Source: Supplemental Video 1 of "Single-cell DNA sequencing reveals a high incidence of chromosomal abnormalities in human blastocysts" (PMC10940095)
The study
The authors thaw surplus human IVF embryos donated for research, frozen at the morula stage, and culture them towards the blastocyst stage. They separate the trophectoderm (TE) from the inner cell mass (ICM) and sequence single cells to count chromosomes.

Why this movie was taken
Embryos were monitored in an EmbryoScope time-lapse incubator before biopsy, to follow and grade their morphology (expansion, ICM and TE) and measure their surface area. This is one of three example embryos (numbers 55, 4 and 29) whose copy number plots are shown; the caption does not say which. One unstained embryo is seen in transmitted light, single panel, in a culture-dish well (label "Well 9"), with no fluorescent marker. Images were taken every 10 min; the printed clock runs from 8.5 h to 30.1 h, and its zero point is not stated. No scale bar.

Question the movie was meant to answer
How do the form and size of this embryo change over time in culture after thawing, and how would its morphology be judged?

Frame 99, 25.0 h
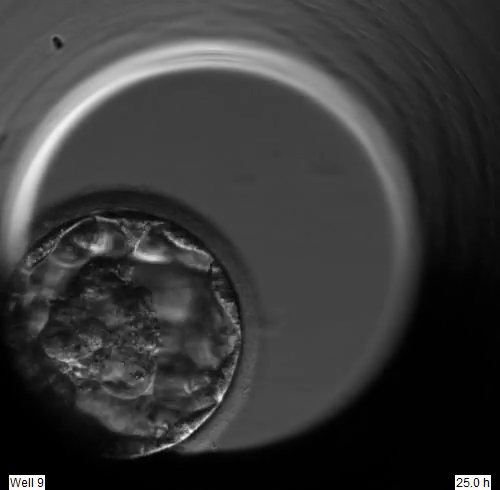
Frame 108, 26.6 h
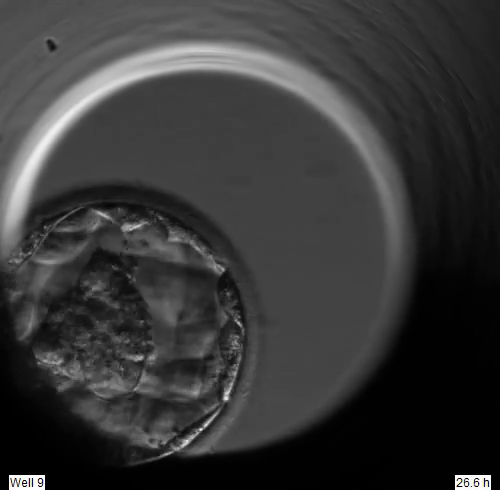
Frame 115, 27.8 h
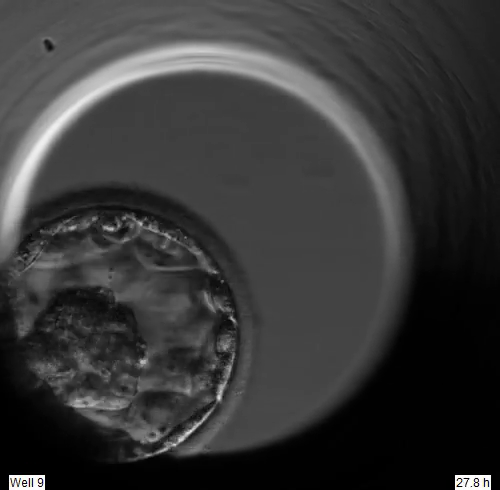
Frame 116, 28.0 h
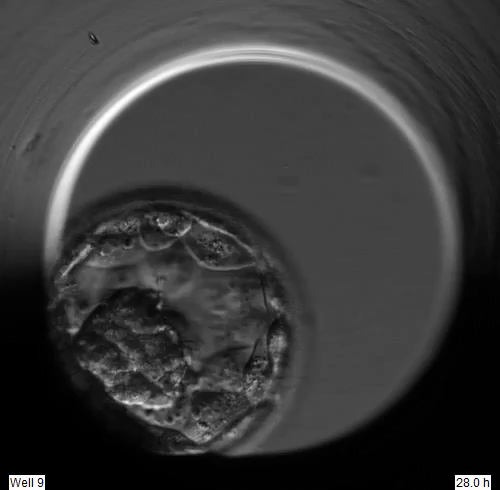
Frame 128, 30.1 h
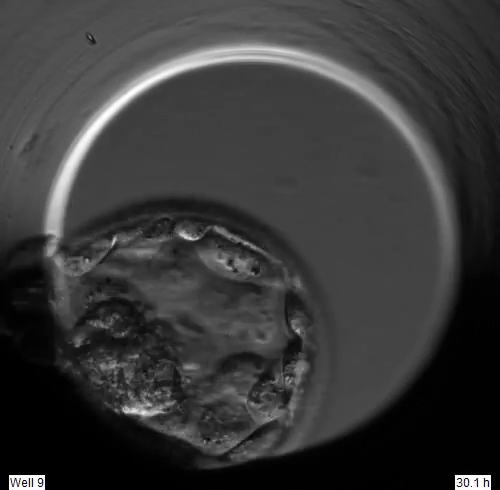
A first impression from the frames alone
Blastocyst fails repeatedly at about the same size: two leaks, then herniation. The frames show sudden fluid loss at 24.4-24.6 h. The embryo refills to about the same peak size by 27.5 h and loses fluid again by 27.6 h. It then regrows by about 29.2 h to near that size, allowing for the focus change, and a bulge appears outside the flank from about 29.6 h. From other work, tension and junction strength are thought to limit blastocyst size by setting when the epithelium leaks. My inference is a mechanical ceiling, where the weakest element yields: first a cell junction, later an opening in the zona. With so few events, coincidence remains possible.

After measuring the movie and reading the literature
Similar-size blastocyst collapses, but no fixed size limit
A human blastocyst lost fluid twice at almost the same size, but it had already collapsed once when much smaller and a sister embryo also collapsed at clearly different sizes, so the movies do not show a fixed mechanical size limit.

A blastocyst inflates by pumping fluid into a cavity sealed by the trophectoderm, and often empties suddenly and refills. The first reader saw this twice at one size, then a herniation, and inferred a mechanical ceiling. The counts speak against it: of 8 sudden losses in two embryos, 5 start in a narrow late size band and 3 start clearly smaller. The decisive test, changing contractility or pumping, cannot be run on these movies.

The two late leaks are real. The zona's outer radius was 157.1 px at frame 95 and fell to 148.7 by frame 98; it refilled to 158.1 at frame 113, then fell to 153.2. The peaks differ by about 0.6%. The recoil shows that the zona was stretched. Neither event is drift or focus: the well is steady there.

The third member of the series does not hold. Between frames 115 and 116 the image jumps, the well shifts about 51 px and the focus changes; the same zona arc then reads up to 4.5 px differently. The bulge from frame 125 is genuine, with a 6-8 px fall in upper zona radius. It needs an opening in the zona, whose origin (natural, ICSI slit or handling) cannot be told.

The sequence also leaves out a collapse. At frames 34-35 the embryo shrank to a lobed ball with the zona still unstretched. Video 3 shows five losses, from equivalent radii of about 186, 207, 209-211, 209 and 197 px, the last without refill. Video 2 shows no sudden collapse. A fixed size limit is rejected. A softer, stage-dependent limit survives weakly, because late peaks cluster; part of that is expected from time spent near full size.

Trophectoderm cells thicken before the outline shrinks in 3 of 8 losses, but not clearly in 3 others. Division, contraction or an early leak could each cause it; no marker separates them.

The source paper measures outlines hourly for an expansion rate (Figure 1F) and does not mention collapse in the passages searched. The nearest paper, PMC6334947, found contraction in 22 of 28 expanded frozen-thawed blastocysts and blamed stretched junctions. Pressure-driven failure with resealing is also proposed (PMC11247853). What is left is a within-embryo size comparison, which came out inconstant.

Verdict: ordinary spontaneous collapse. The equal-size pair is real, but two events do not make a ceiling.

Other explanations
1. Fixed mechanical ceiling with the weakest element yielding (first reader). For: late peaks 157.1 and 158.1 px; growth slows before the second. Against: 3 of 8 losses start clearly smaller, one without refill; growth did not slow before leak 1. Strict form refuted. About 0.03.
2. Soft, stage-dependent ceiling: leak risk rises as the zona stretches. For: 5 of 8 losses lie in a late band. Against: only 2 and 3 events per embryo; dwell time alone gives some clustering; Video 3 ends at 212 px, its largest, uncollapsed. About 0.3, overlapping with the best explanation.
3. Mitotic or contractile TE trigger. For: TE cells thicken 10-20 min before the outline shrinks in 3 of 8 losses (frames 95 and 112-113 here; Video 3 frames 66-68). Against: no clear thickening before 3 others (frame 34; Video 3 frames 38 and 95) and the remaining two could not be judged; thickening may itself be early leak; no marker. About 0.25 as a general trigger.
4. Fixed waiting time. Against: intervals of about 10.2 h and 3.0 h here, irregular in Video 3. About 0.03.
5. Herniation through an opening made in handling (dish moved between frames 115 and 116) or an ICSI slit. For: the jump precedes the bulge by about 1.6 h; the same group discusses slits and herniation. Against: the Methods read do not mention laser opening. Cannot be told apart from natural hatching.
6. Focus or drift artefact. Rejected for leaks 1 and 2 (well steady, zona recoils); accepted for the size comparison after frame 115.

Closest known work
Nearest: PMC6334947 (opened in passages): time-lapse of frozen-thawed human blastocysts, area before and after each contraction; 22 of 28 expanded blastocysts contracted, mean 2.0 times; contractions more frequent with fewer TE cells per maximal area, with stretched junctions proposed to be physically prone to collapse. Same phenomenon and nearly the same idea. Left as new: only the comparison of successive pre-collapse sizes within one embryo, not found in the passages read, and here not constant.
PMC11247853 (opened in passages): single and multiple collapses in 3288 blastocysts; proposes acute TE failure under rising pressure, leak relaxing tension, gaps closing again, and cell rounding in division as a leak source. Same mechanism, as a hypothesis.
PMC10546075 (opened in passages): meta-analysis; pooled collapse incidence 37%, mechanism unclear.
PMC8933899 (opened in passages): the source's surface-measurement method; notes collapses and cites slits in ICSI zonae with TE herniation and possibly smaller maximum size. Close to the final event.
PMC6993169 (abstract only): collapse and pregnancy outcome.
The mouse lumen-pressure work was searched for and not found, so it is recalled knowledge only.

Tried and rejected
Circle fits to the TE arc were ill-conditioned because the lower-left flank is in shadow; a zona-edge arc was used instead. First segmentation of Videos 2 and 3 caught debris: replaced by an ellipse fit for Video 3, and by kymographs and viewing for Video 2. In Video 3 the fit is wrong at frames 40-42 and 44 (jumps onto debris); the loss at frame 39 rests on the images, and the pre-loss 186 px on frame 38. A check returned nothing and was repeated as a check. Rays at 0 and 20 degrees in a check mis-tracked and were ignored. The well-edge reading of Video 2 failed at frame 102, so no cross-embryo ceiling was tested: no scale bar, different magnifications.

